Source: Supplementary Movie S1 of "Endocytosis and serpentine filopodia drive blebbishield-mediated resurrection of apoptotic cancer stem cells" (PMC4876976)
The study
The authors work with human RT4 bladder cancer cells. Drug-treated apoptotic cells break up into apoptotic bodies; the authors call the structures rebuilt from these bodies blebbishields, which can attach and form spheres. They study the membrane behaviour and signalling involved.

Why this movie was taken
It follows the fate of membrane that was on the blebbishield surface. Blebbishields were isolated with medium containing cisplatin and lithium chloride, their surface membranes were labelled for 5 min with the red lipid dye PKH26, and they were left to form spheres for 16 h before time-lapse imaging. The exact line is not stated for this movie; it is probably parental RT4 (RT4P). Three panels show the same field: left, bright field; middle, PKH26 (red); right, merge. Red marks the labelled membrane lipid, not a particular protein or organelle. Scale bar 100 µm. There are 65 frames; no clock is printed and the frame interval is not stated.

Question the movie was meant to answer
Where is the PKH26-labelled membrane during the recording, and does its distribution change over time?

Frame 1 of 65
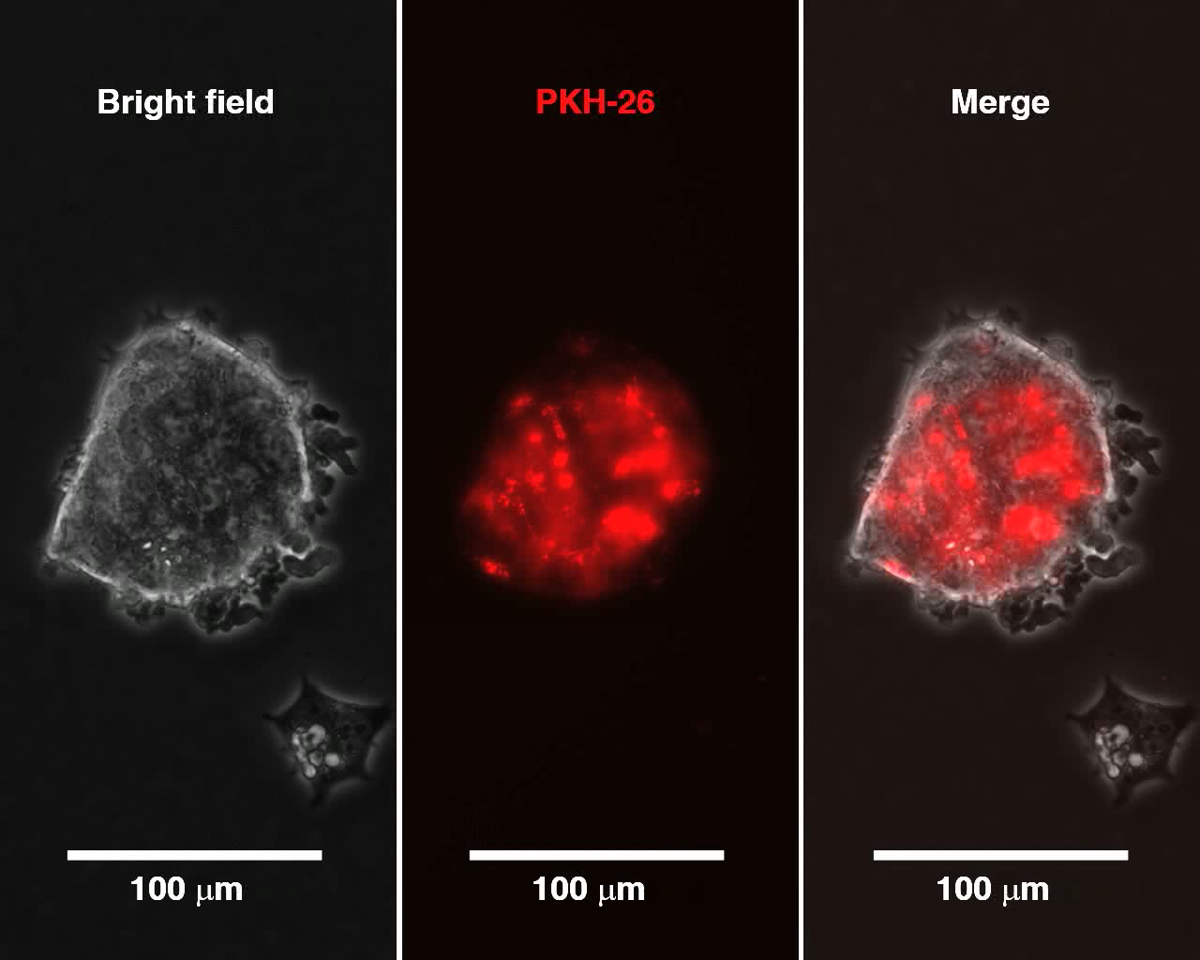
RT4 bladder cancer cells driven into apoptosis shed membrane-bound apoptotic bodies, and some of these rejoin into blebbishields, which can attach to one another and build spheres. PKH26 inserts its lipid tails into whatever membrane is exposed during the 5 min labelling, so it works as a pulse tag: lipid that was on the surface then can be followed as it stays put, is internalised by endocytosis, or is buried when blebbishields fuse or pack together. The movie asks where that lipid lies 16 h later and whether it is still moving.

The blebbishields have already assembled into a compact mass about 100 µm across, with a smooth, taut margin along much of its edge and small, irregular bodies clinging outside, mostly on one flank. The labelled membrane no longer forms an even coat. It is concentrated in large patches and many small puncta within the outline, while most of the margin and the clinging bodies are weakly labelled. This fits internalisation, probably into endosome-like vesicles, but labelled blebbishields enclosed by less labelled neighbours would look similar, and widefield imaging cannot separate interior from upper or lower surface. A spread, spiky cell nearby contains large vacuoles but almost no PKH26, so it either escaped labelling or lost its dye.

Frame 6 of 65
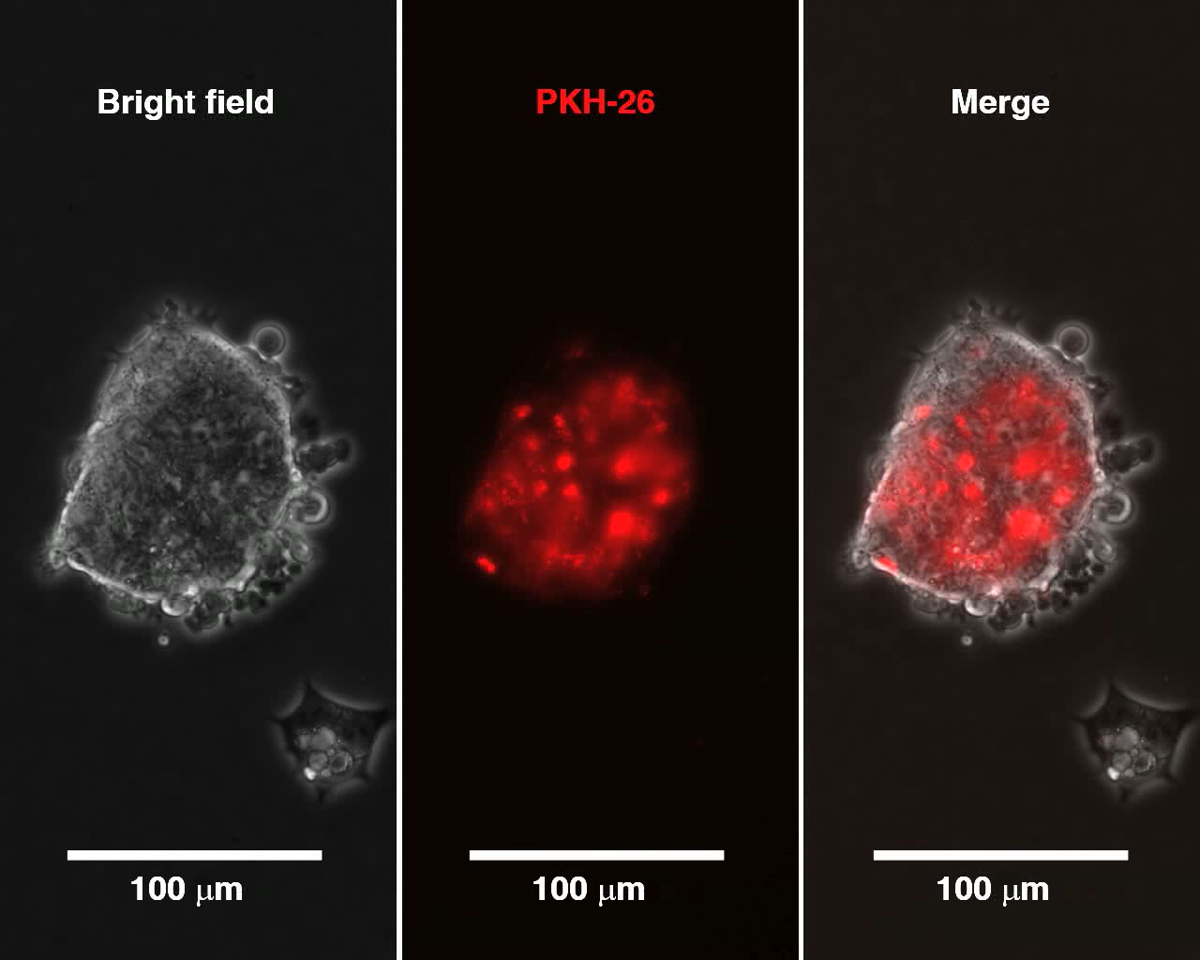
The surface of the sphere is actively blebbing while most of the PKH26-labelled lipid beneath it shifts only locally. Several bodies along the flank change shape from frame to frame, and clear round blisters swell from the margin. One near the top appears by frame 3 and persists, and another stands out on the flank now. So at least some of what I first called clinging bodies are live protrusions. In other cells, such blebs form when actomyosin contraction pushes cytoplasm out where membrane has detached from its cortex, which is probably happening here. The neighbouring vacuolated cell also puts out a rounded bleb and loses it within about two frames.

The blebs show no obvious PKH26, so labelled lipid is not visibly feeding them, though a thin membrane could fall below detection. Most puncta keep their arrangement, but the two broadest patches, near the flank, draw together: between frames 3 and 6 the elongated one shortens to a compact core with a faint tail. Labelled vesicles or bodies packing closer, or simply tilting, would both look like this. The sudden dimming in the current frame accompanies a darker background, so it is not evidence of lipid loss.

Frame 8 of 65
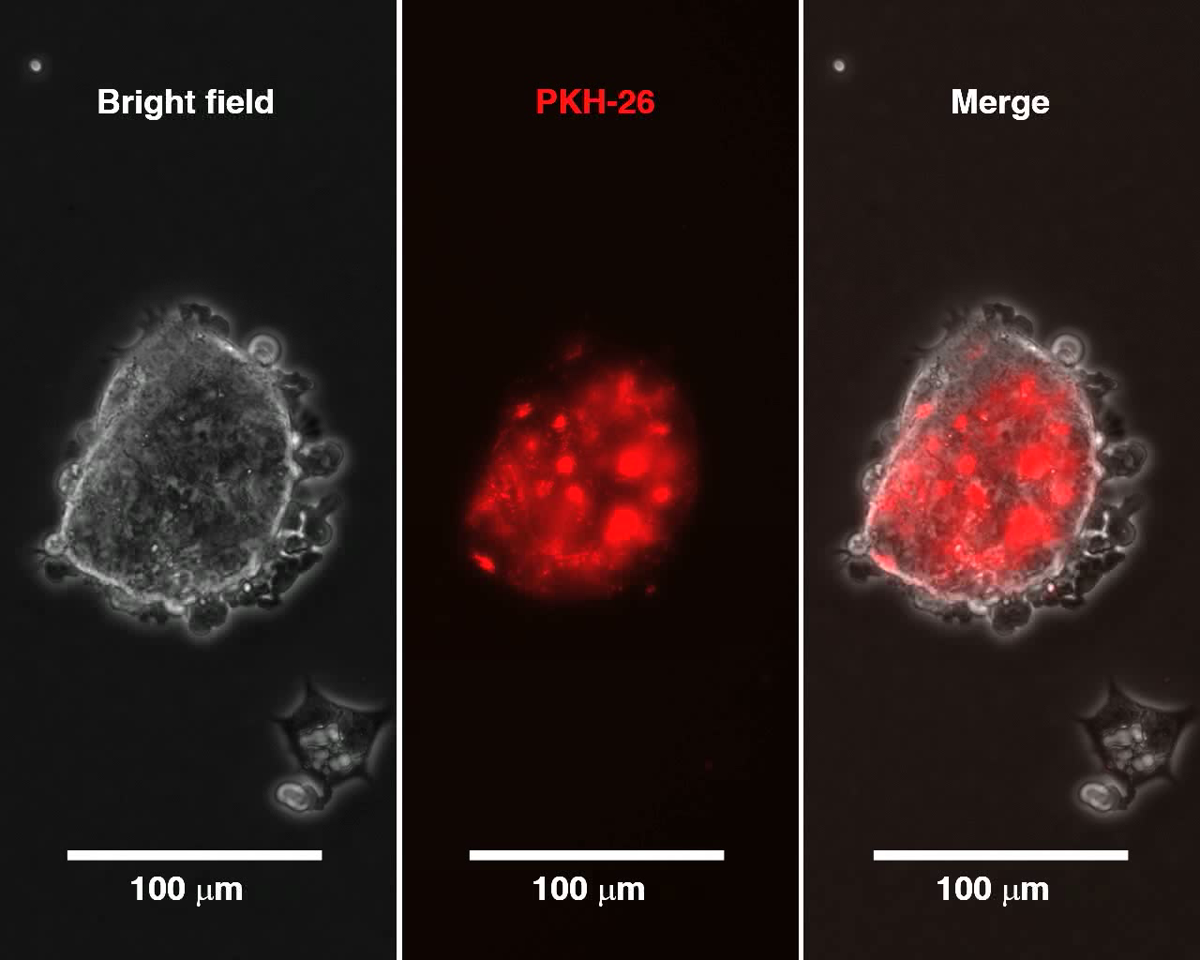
The sphere keeps remodelling its outer surface, and protrusive activity now reaches beyond the original flank. Lobes have grown or changed shape around the apex, along the lower edge and at a few points on the opposite side, while the taut margin beneath them holds its outline. The round blister near the apex persists but has become smaller and sits closer to the margin, as a bleb does when actin and myosin reassemble under its membrane and pull it back, although neither protein is labelled here.

The neighbouring vacuolated cell again extends a rounded body, small at frame 7 and more distinct now. This is probably another bleb, though a drifting body touching the cell could look similar.

The PKH26 patches keep their positions, and their brightness recovers together with the background, which supports reading the earlier dimming as an imaging change. The surface therefore turns over its shape much faster than the labelled lipid redistributes, and the new lobes still show little or no dye.

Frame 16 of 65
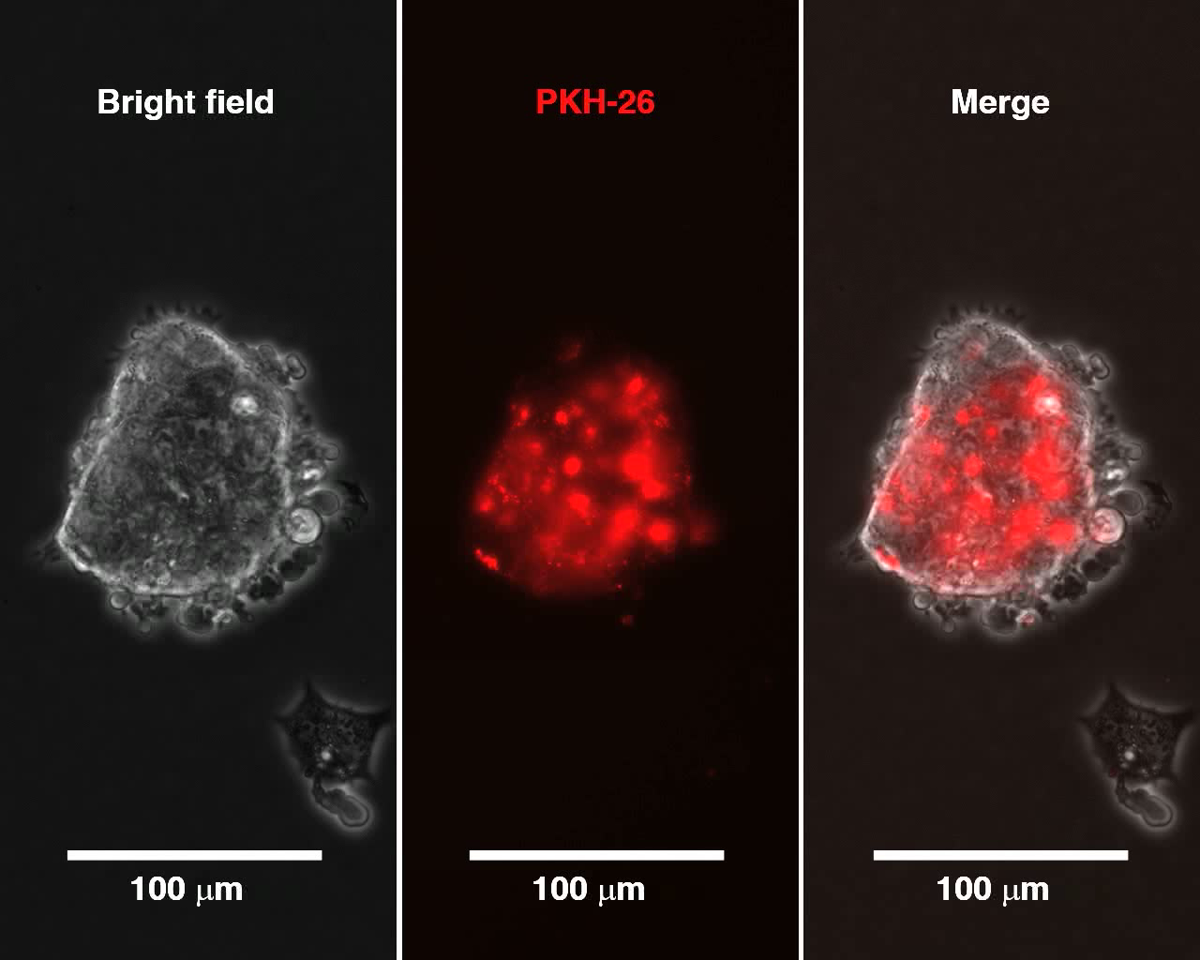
The sphere now carries labelled membrane on its protruding flank, which had not been visible before. At frame 12 a round, refractile body and a patch of dim PKH26 signal appear together beyond that margin. By the current frame both lie about 30 µm lower on the flank, with the signal overlapping the body, and a tiny labelled spot sits in a body at the lower edge. This revises my view that protruding material lacks dye. Label and body shifting together suggest a labelled blebbishield moving along the margin, though separate blebs filling in turn with labelled cytoplasm would look similar.

Inside, the large patches nearest this flank separate and rearrange, while many puncta on the opposite side stay put, so redistribution is mostly local. Blebs cycle much faster: one swells on the far side at frame 11 and is gone by 12, and the apical blister re-expands, then collapses into irregular lobes.

The neighbouring cell's rounded body appears alternately beside and over it, so some of the apparent vacuoles may have been this bleb seen from above.

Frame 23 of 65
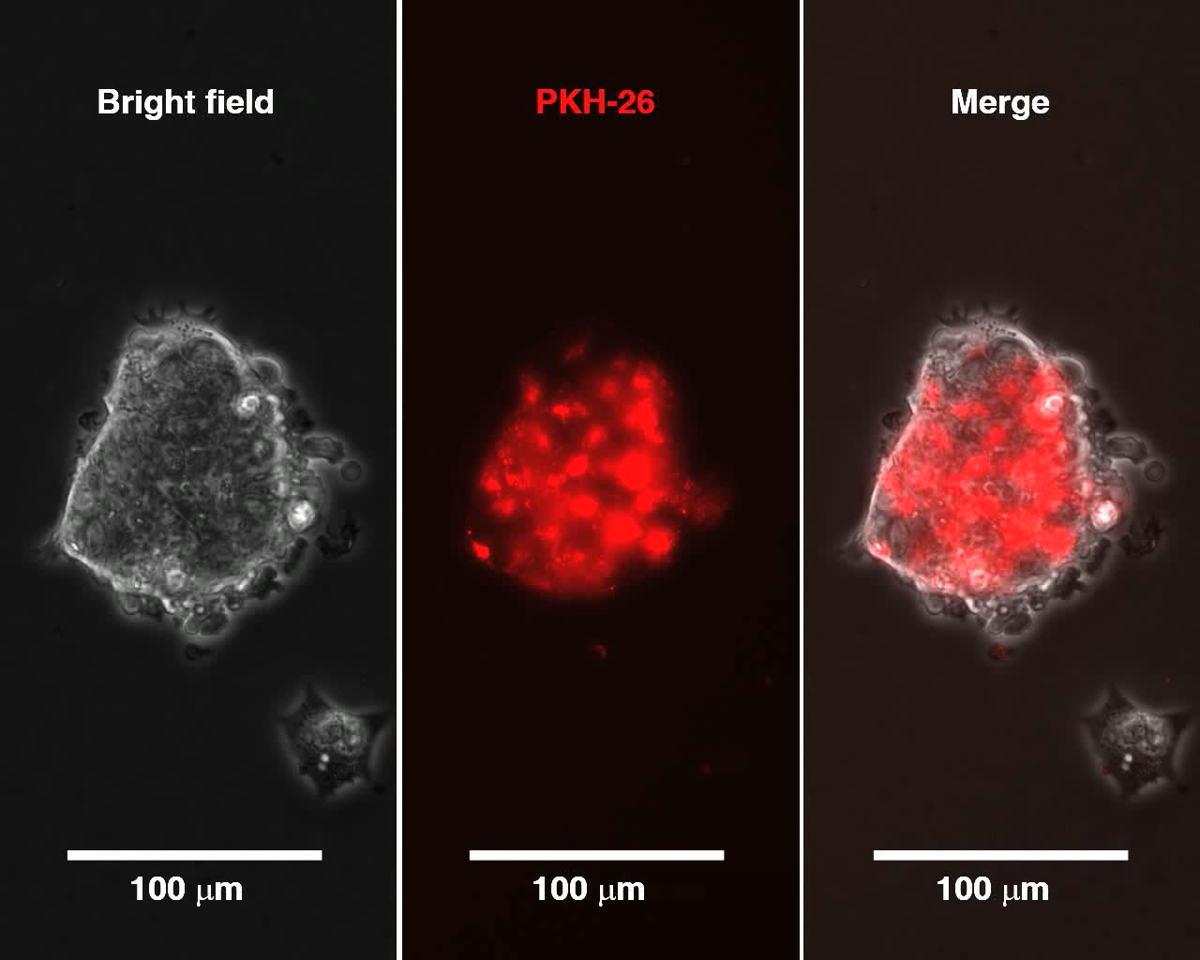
The sphere keeps relocating its labelled membrane in small steps while the surface blebs cycle quickly. A PKH26-positive body shifts about 11 µm outward from the lower edge between frames 16 and 17 and then stays there, probably carried on an extending protrusion. Beyond the flank, the dim signal fades and returns, now with distinct puncta. That fits labelled vesicles or fragments moving with the protrusions, though loosely attached labelled bodies would look similar.

Inside, label brightens under the upper shoulder on the flank's own side by frame 20, beneath a compact refractile body that has rested there since about frame 16; the body may carry label or only brighten what lies below. On the opposite side, a string of puncta bunches, stretches and bunches again, so rearrangement is not confined to the flank side as I had suggested. The patches look broader and brighter now, but the background also rises, so this does not show added label.

The refractile flank body compacts by frame 17, while a tongue with a rounded tip grows above it. The neighbouring cell's unlabelled bleb lengthens, rounds up by frame 19, extends again by 21, then lies over the cell, consistent with repeated actomyosin-driven blebbing.

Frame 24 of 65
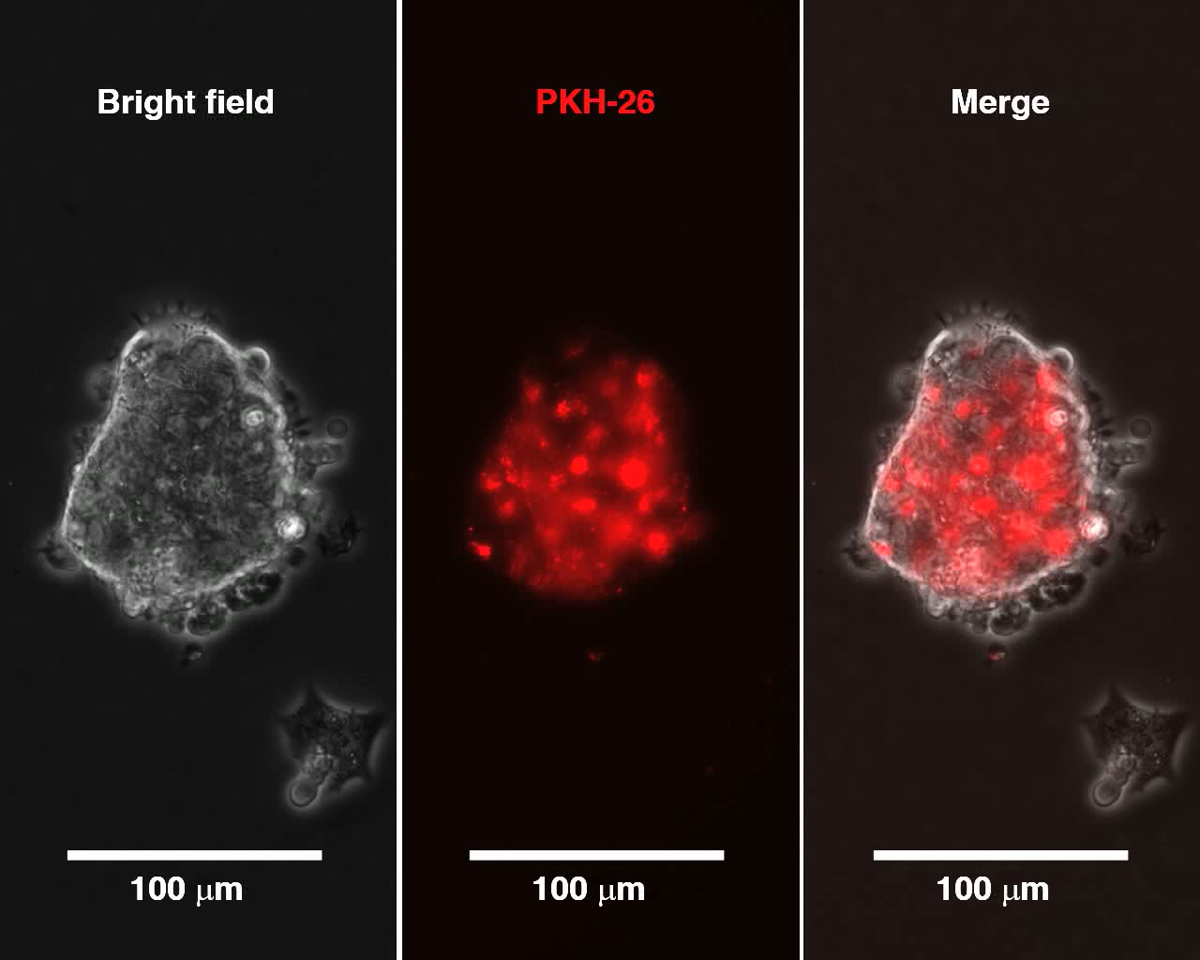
The sphere pulls its labelled flank material back toward the body: the dim PKH26 haze and puncta that reached past the margin now lie close against it. Part of that loss may be the overall dimming, but the puncta themselves sit nearer the edge, as expected if a protrusion retracted with its vesicles. The blister on the upper shoulder shrinks to a tight round knob, probably through cortical contraction. The round body by the flank tongue swings from below its tip to above it, so it is probably a separate or tethered body, not the tongue's own tip as I had described it.

Inside, the main patches hold their places. Several now resolve as rounded bodies, the largest about 12 µm across. Even allowing for blur, that is too large for a single ordinary endosome and favours vesicle clusters or whole labelled blebbishields, alongside smaller vesicle-like puncta.

The neighbouring cell thrusts its bleb out again on a narrow neck, still without dye.

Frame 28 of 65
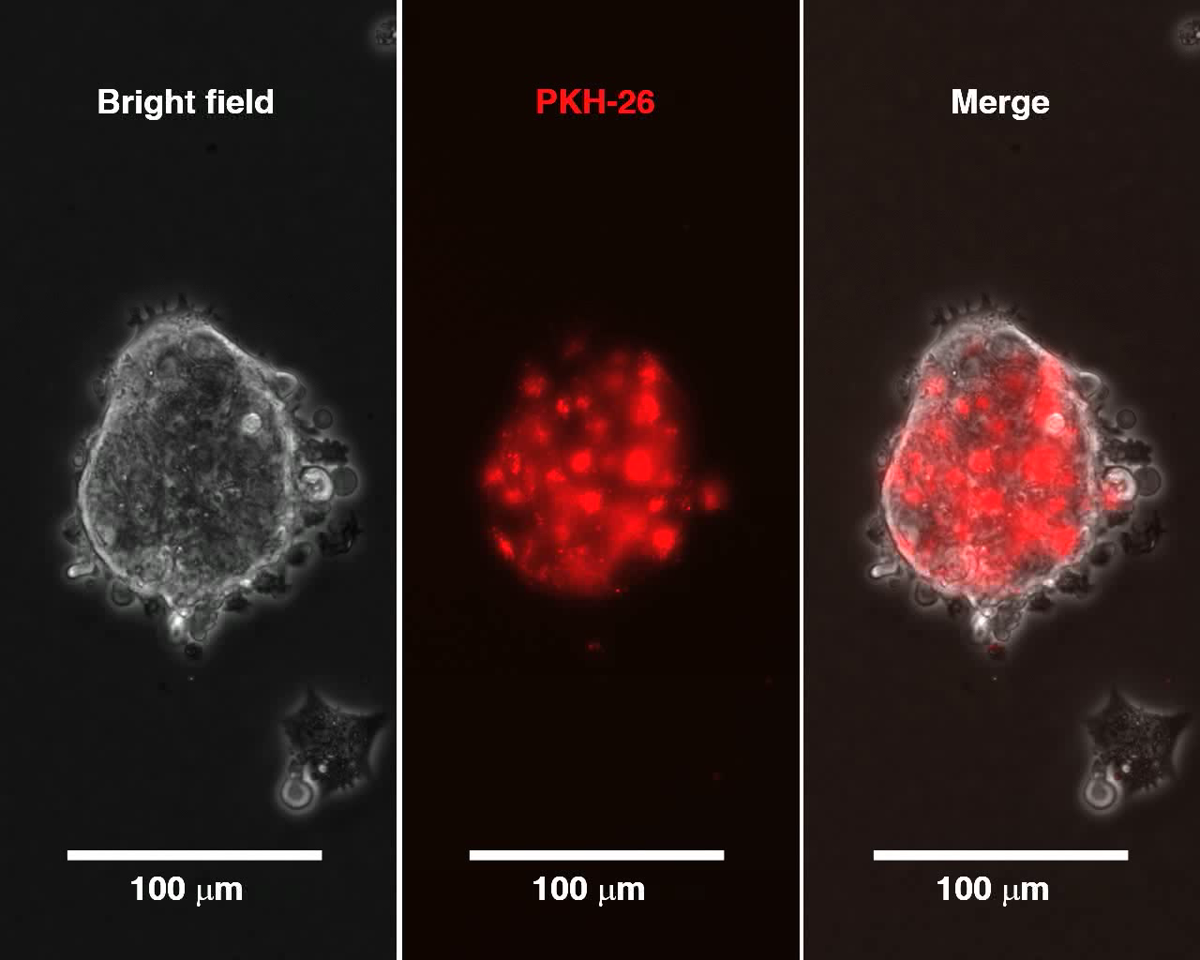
The sphere shows labelled lipid moving on its flank in step with blebbing there. When the refractile lower-flank body swells into a round blister at frame 25, a distinct PKH26 spot appears beyond the margin at the same level. As the blister shrinks over the next two frames, only haze remains. At frame 28 that place is empty of refractile material and a round body, labelled at its base, stands about 20 µm higher. The simplest reading is one labelled, blebbing blebbishield shifting along the margin, although a fresh bleb filled with labelled vesicles remains possible. A smooth, unlabelled round body about 12 µm across also appears just outside this flank at frame 27 and stays, probably a detached bleb.

The sphere also draws in its opposite lower corner, mostly between frames 24 and 25, and becomes rounder. The labelled patch there moves inward with it, so tissue-scale contraction, probably by actomyosin, shifts lipid without trafficking. The central patches largely keep their arrangement.

The neighbouring cell retracts its bleb by frame 25, re-extends it sideways, then rounds it up again, still unlabelled.

